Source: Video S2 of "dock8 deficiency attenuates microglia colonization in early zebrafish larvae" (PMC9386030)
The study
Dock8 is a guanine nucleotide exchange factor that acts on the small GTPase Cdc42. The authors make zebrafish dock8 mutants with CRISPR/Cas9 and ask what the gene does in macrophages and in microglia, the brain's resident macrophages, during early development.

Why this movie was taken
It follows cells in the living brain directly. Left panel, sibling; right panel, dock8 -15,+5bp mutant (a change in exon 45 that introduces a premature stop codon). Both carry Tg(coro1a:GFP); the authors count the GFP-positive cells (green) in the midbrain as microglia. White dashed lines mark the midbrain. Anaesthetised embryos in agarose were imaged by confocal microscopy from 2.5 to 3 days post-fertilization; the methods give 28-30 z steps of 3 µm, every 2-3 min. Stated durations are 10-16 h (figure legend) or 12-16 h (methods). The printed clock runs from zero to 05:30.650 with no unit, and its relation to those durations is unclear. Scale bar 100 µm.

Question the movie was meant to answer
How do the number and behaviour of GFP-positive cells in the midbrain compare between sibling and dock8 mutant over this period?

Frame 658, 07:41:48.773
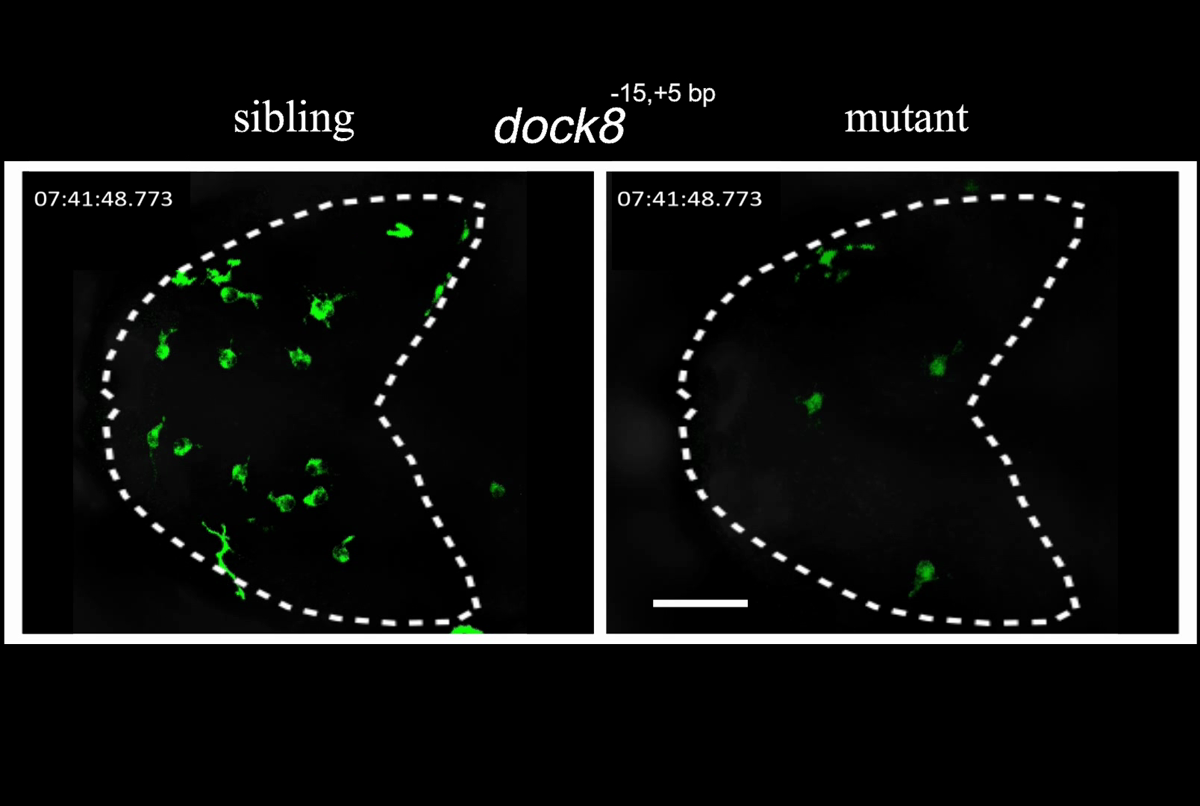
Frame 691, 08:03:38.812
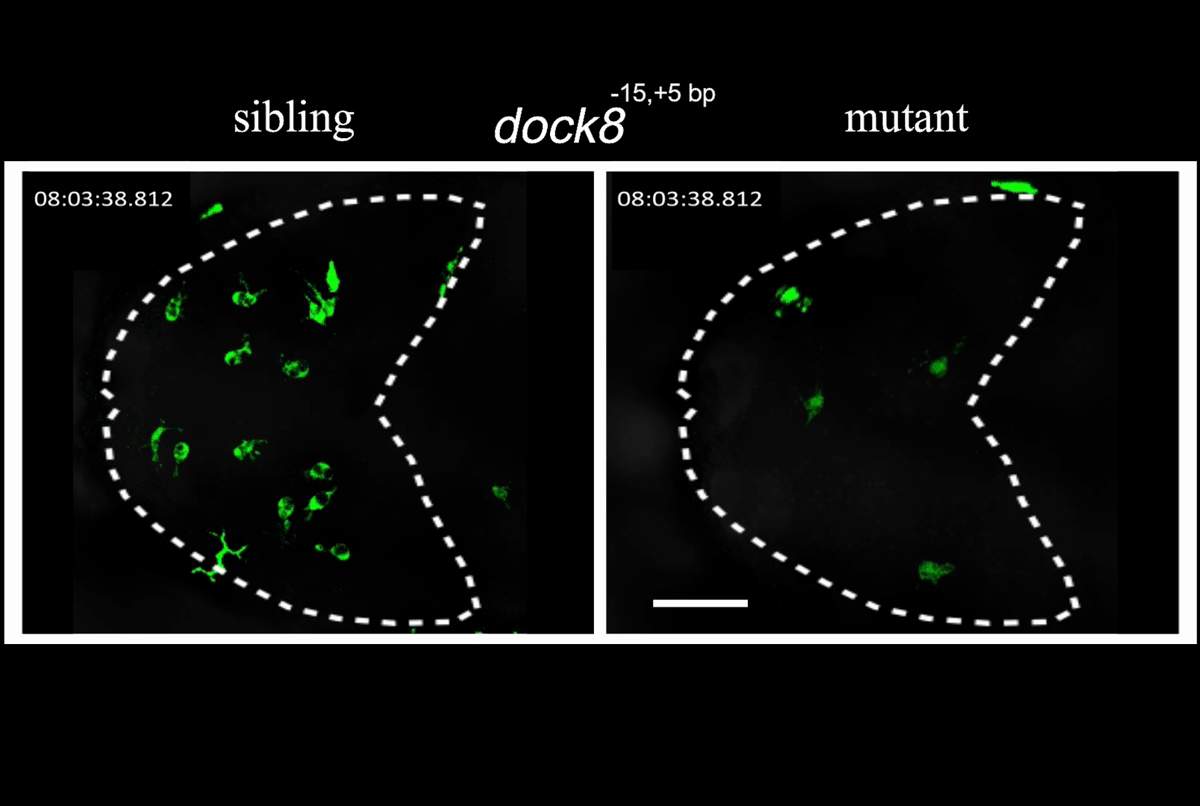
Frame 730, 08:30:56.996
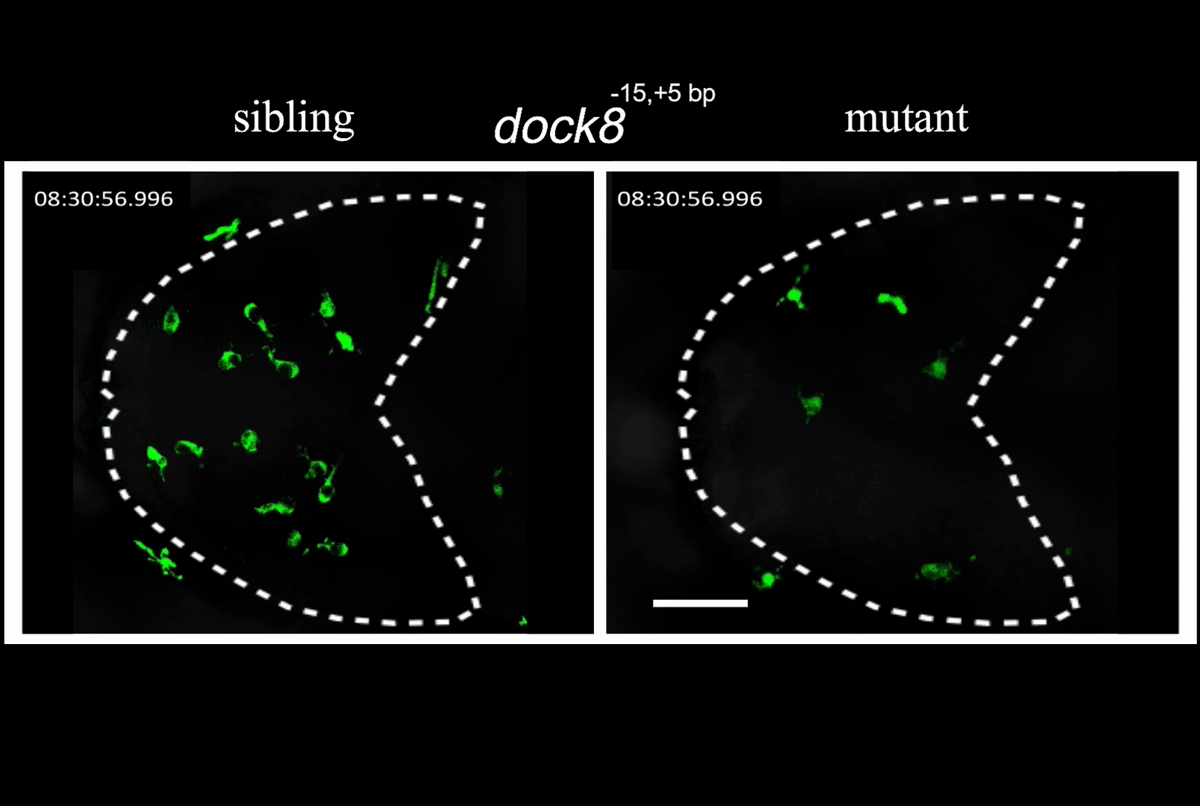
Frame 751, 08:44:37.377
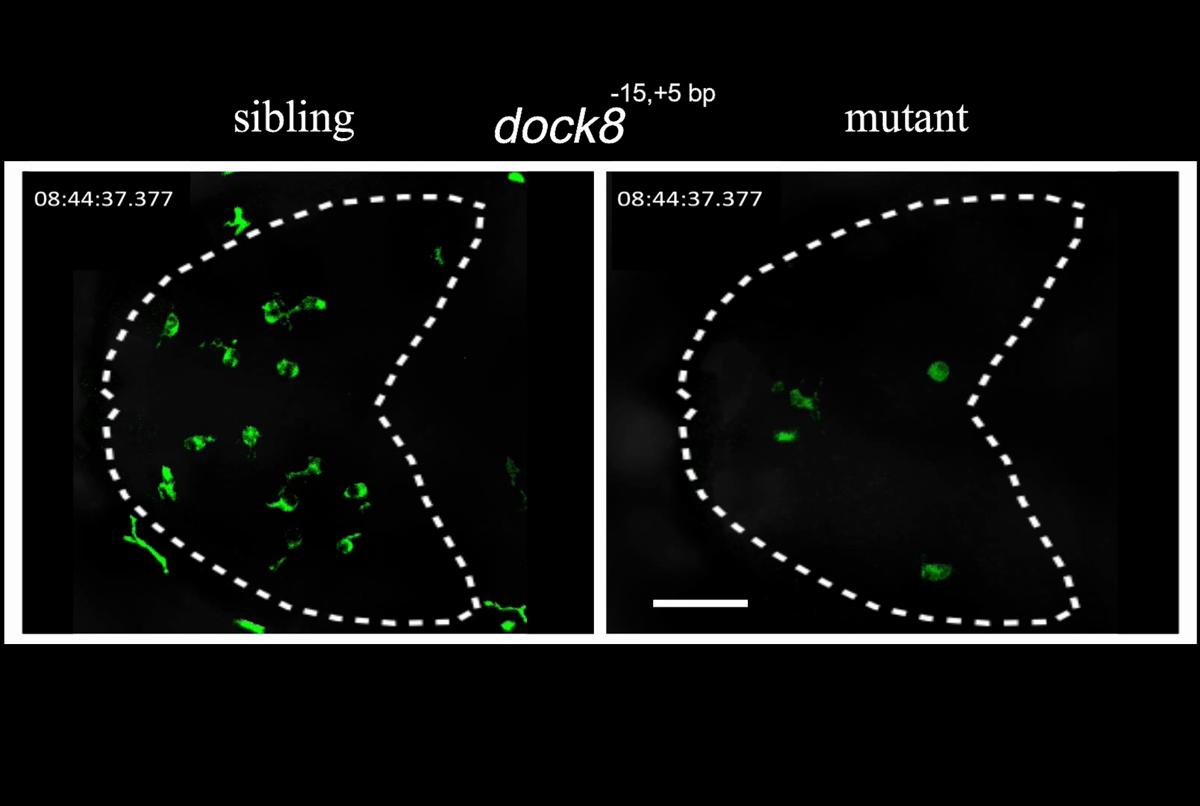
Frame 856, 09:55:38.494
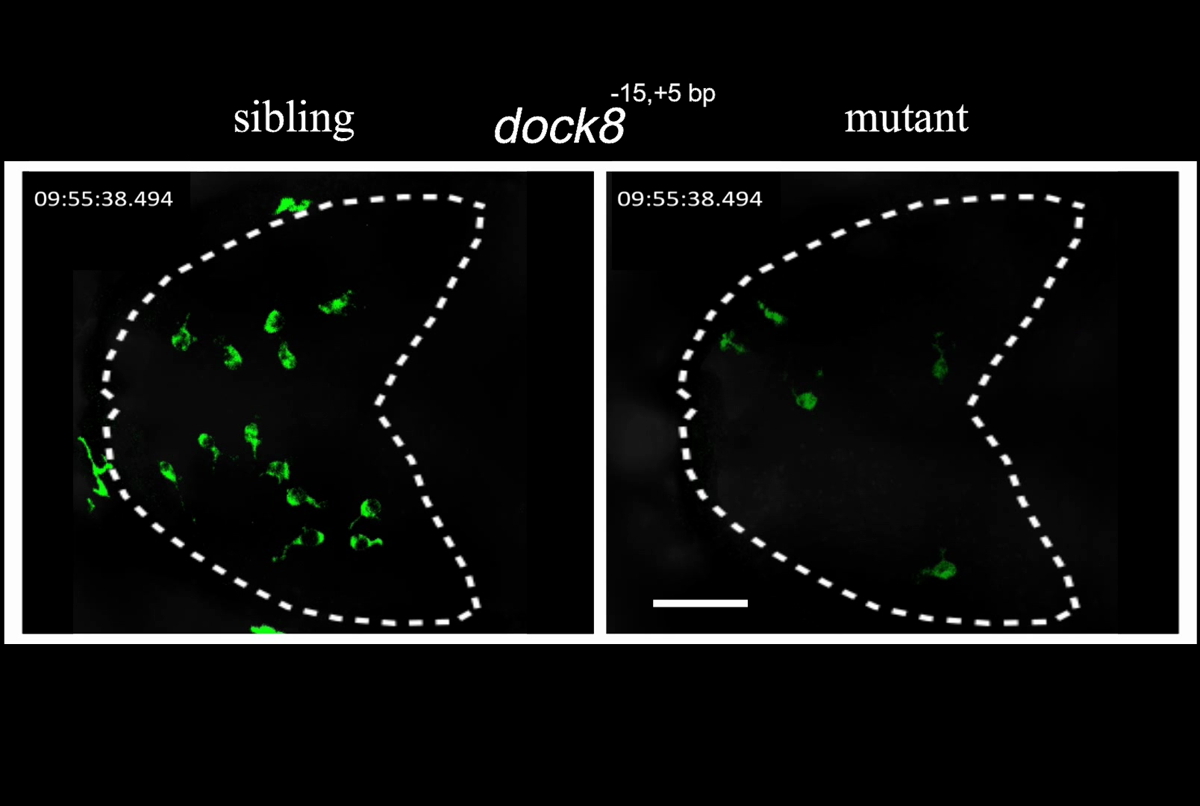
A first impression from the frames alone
A branched cell appears to crawl around the outside of the anterior midbrain, crossing the midline without settling inside. Seen: a bright, strongly branched cell probes inward across one anterolateral margin (07:39 to 08:03), then withdraws. A similarly bright, branched cell then occupies successive positions along the border: anterolateral (08:44), near the anterior midline (09:28 to 10:50), across the midline (11:17) and at the opposite anterolateral margin (11:44 to 12:15). The notes treat these as separate edge cells. Read as one cell, it covers roughly 400 µm of border in about 4.5 h (my estimate from the scale bar), far slower than the rovers and more directional than the residents. Established: precursors enter the tectum from outside. Inference: a distinct searching mode may follow a vessel, meninx or basement membrane, with failed entry attempts. A later entrant (about 14:07 onward) appears on the side where it ended, but a link is only a guess.

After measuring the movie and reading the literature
Branched cell circles the fish midbrain's front edge
In one living zebrafish larva, one branched immune cell reached into the midbrain outline for about an hour, pulled back, then crept about a third of a millimetre around the front edge and across the midline before leaving the imaged area.

Microglial precursors reach the zebrafish midbrain from outside, and the source paper counts how many get in. The first reader noticed a cell that seemed to go round instead. What cannot be tested comes first: the movie is a projection without vessel, meninx or skin labels, so the layer, the cell type and the purpose of its branches stay open.

The journey itself is real. One branched cell in the sibling can be followed as one object over 127 time points, with successive outlines overlapping by 80% at the median and never below 32%. The same follower loses or fails on all 7 fast-cell or interior starts but holds a slow resident, and close views show shape change, not hand-over.

The cell first moves backward about 65 µm along the margin. More than half of its area then lies inside the drawn line for about 50 min, with branches reaching 43 µm in. It withdraws, reverses, and covers 343 µm of border in 4.05 h, past the anterior midline. It then slides out of the imaged tile, so "without settling" holds only while it is in view.

It is an exception. Of 10 edge tracks lasting about 55 min or more in the sibling, 1 travels far and 9 stay within 81 µm. In the mutant 0 of 8 edge tracks is comparable, although two cells slide roughly 60-107 µm near the anterior midline. Its speed, about 105 µm/h, exceeds that of residents (14-50 µm/h) but lies within the spread of sibling yolk-sac macrophages in Fig. 4B. Both facts speak against a distinct searching mode.

One other branched cell on the same margin extends inward and ends wholly inside the line before fading. Probing may precede entry, but this is one case without depth.

The simplest reading is an ordinary macrophage or precursor in the mesenchyme or early meninx at the brain edge. The lateral eye-brain entry path is cited by the paper, and a meningeal reporter begins at 54-60 hpf. Skin and a vessel track remain possible. Whether the cell is outside also depends on a hand-drawn line, which Fig. 5C draws differently.

The paper does not describe the journey; Fig. 5C shows stills of it without comment. The nearest paper I opened, PMC8651297, shows precursors moving along vessels before entering retina. What remains new is one tracked border journey at the midbrain (n = 1), and the classic imaging papers could not be opened.

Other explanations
1) Several cells handing over: 0.03. Against: overlap test with a control that fails.
2) Superficial skin macrophage above the border: 0.25. For: bright, branched, projection only. Against: it follows the curved outline for 4 h; branched skin macrophages at about 3 weeks stayed largely in place over 3 h (different age). Not excluded.
3) Vessel-guided crawling: 0.25, compatible with the best explanation. For: narrow curved track. Against: no vessel label; tectal colonization is reported independent of vessels, though that concerns numbers entering.
4) Neutrophil: 0.05. coro1a also marks neutrophils (established knowledge). Against: slow, long branches.
5) Distinct searching mode: 0.05. For: straighter and faster than residents. Against: 1 of 10, ordinary speed.

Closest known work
NEAREST OPENED: PMC8651297 (Ranawat & Masai 2021; passages read): precursors travel on hyaloid vessels, pause outside neural retina, then infiltrate. Same: movement along an outer structure before entry. Differs: retina, with vessel label; it says tectal colonization does not depend on vessels. Left as new: a single-cell border journey at the midbrain, across the midline, with reversal (n = 1).
PMC9386030 (source; opened): same movie, counts; cites lateral and ventral entry paths.
PMC7237208 (Kuil 2020; passages read): 56-72 hpf macrophage spread and later static branched skin macrophages; no border track in passages read.
PMC6451432 (Kuil 2019; passages read): il34 and brain seeding, time-lapse; none in passages read.
PMC12047863 (meninges preprint; passages read): early meninx, meningeal macrophages; none in passages read.
PMC9503817 (abstract only): macrophages cover injured brain surface.
Herbomel 2001, Svahn 2013, Xu 2016, Casano 2016 and Wu 2018 were not opened and may already show such cells. Nine searches found no other match (last).

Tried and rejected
Hand-over between cells: rejected. First border-distance map failed (invalid) and was redone. Link to a later interior entrant: unsupported, the cell leaves through the tile edge. The inner cell beside it at 06:14 is separate (both seen in frames 523-544), but its fate after 547, and whether the edge signal before 523 belongs to either, is unclear. General edge-circling: not supported, 9 of 10 long sibling edge tracks stay within 81 µm. Mutant repeat: 0 of 8 of comparable length; two shorter slides near the anterior midline (about 61-107 µm and 82-84 µm, depending on threshold), the first lying under the dashes and with one weak link (overlap 0.23). One sibling and one mutant, so no genotype comparison.

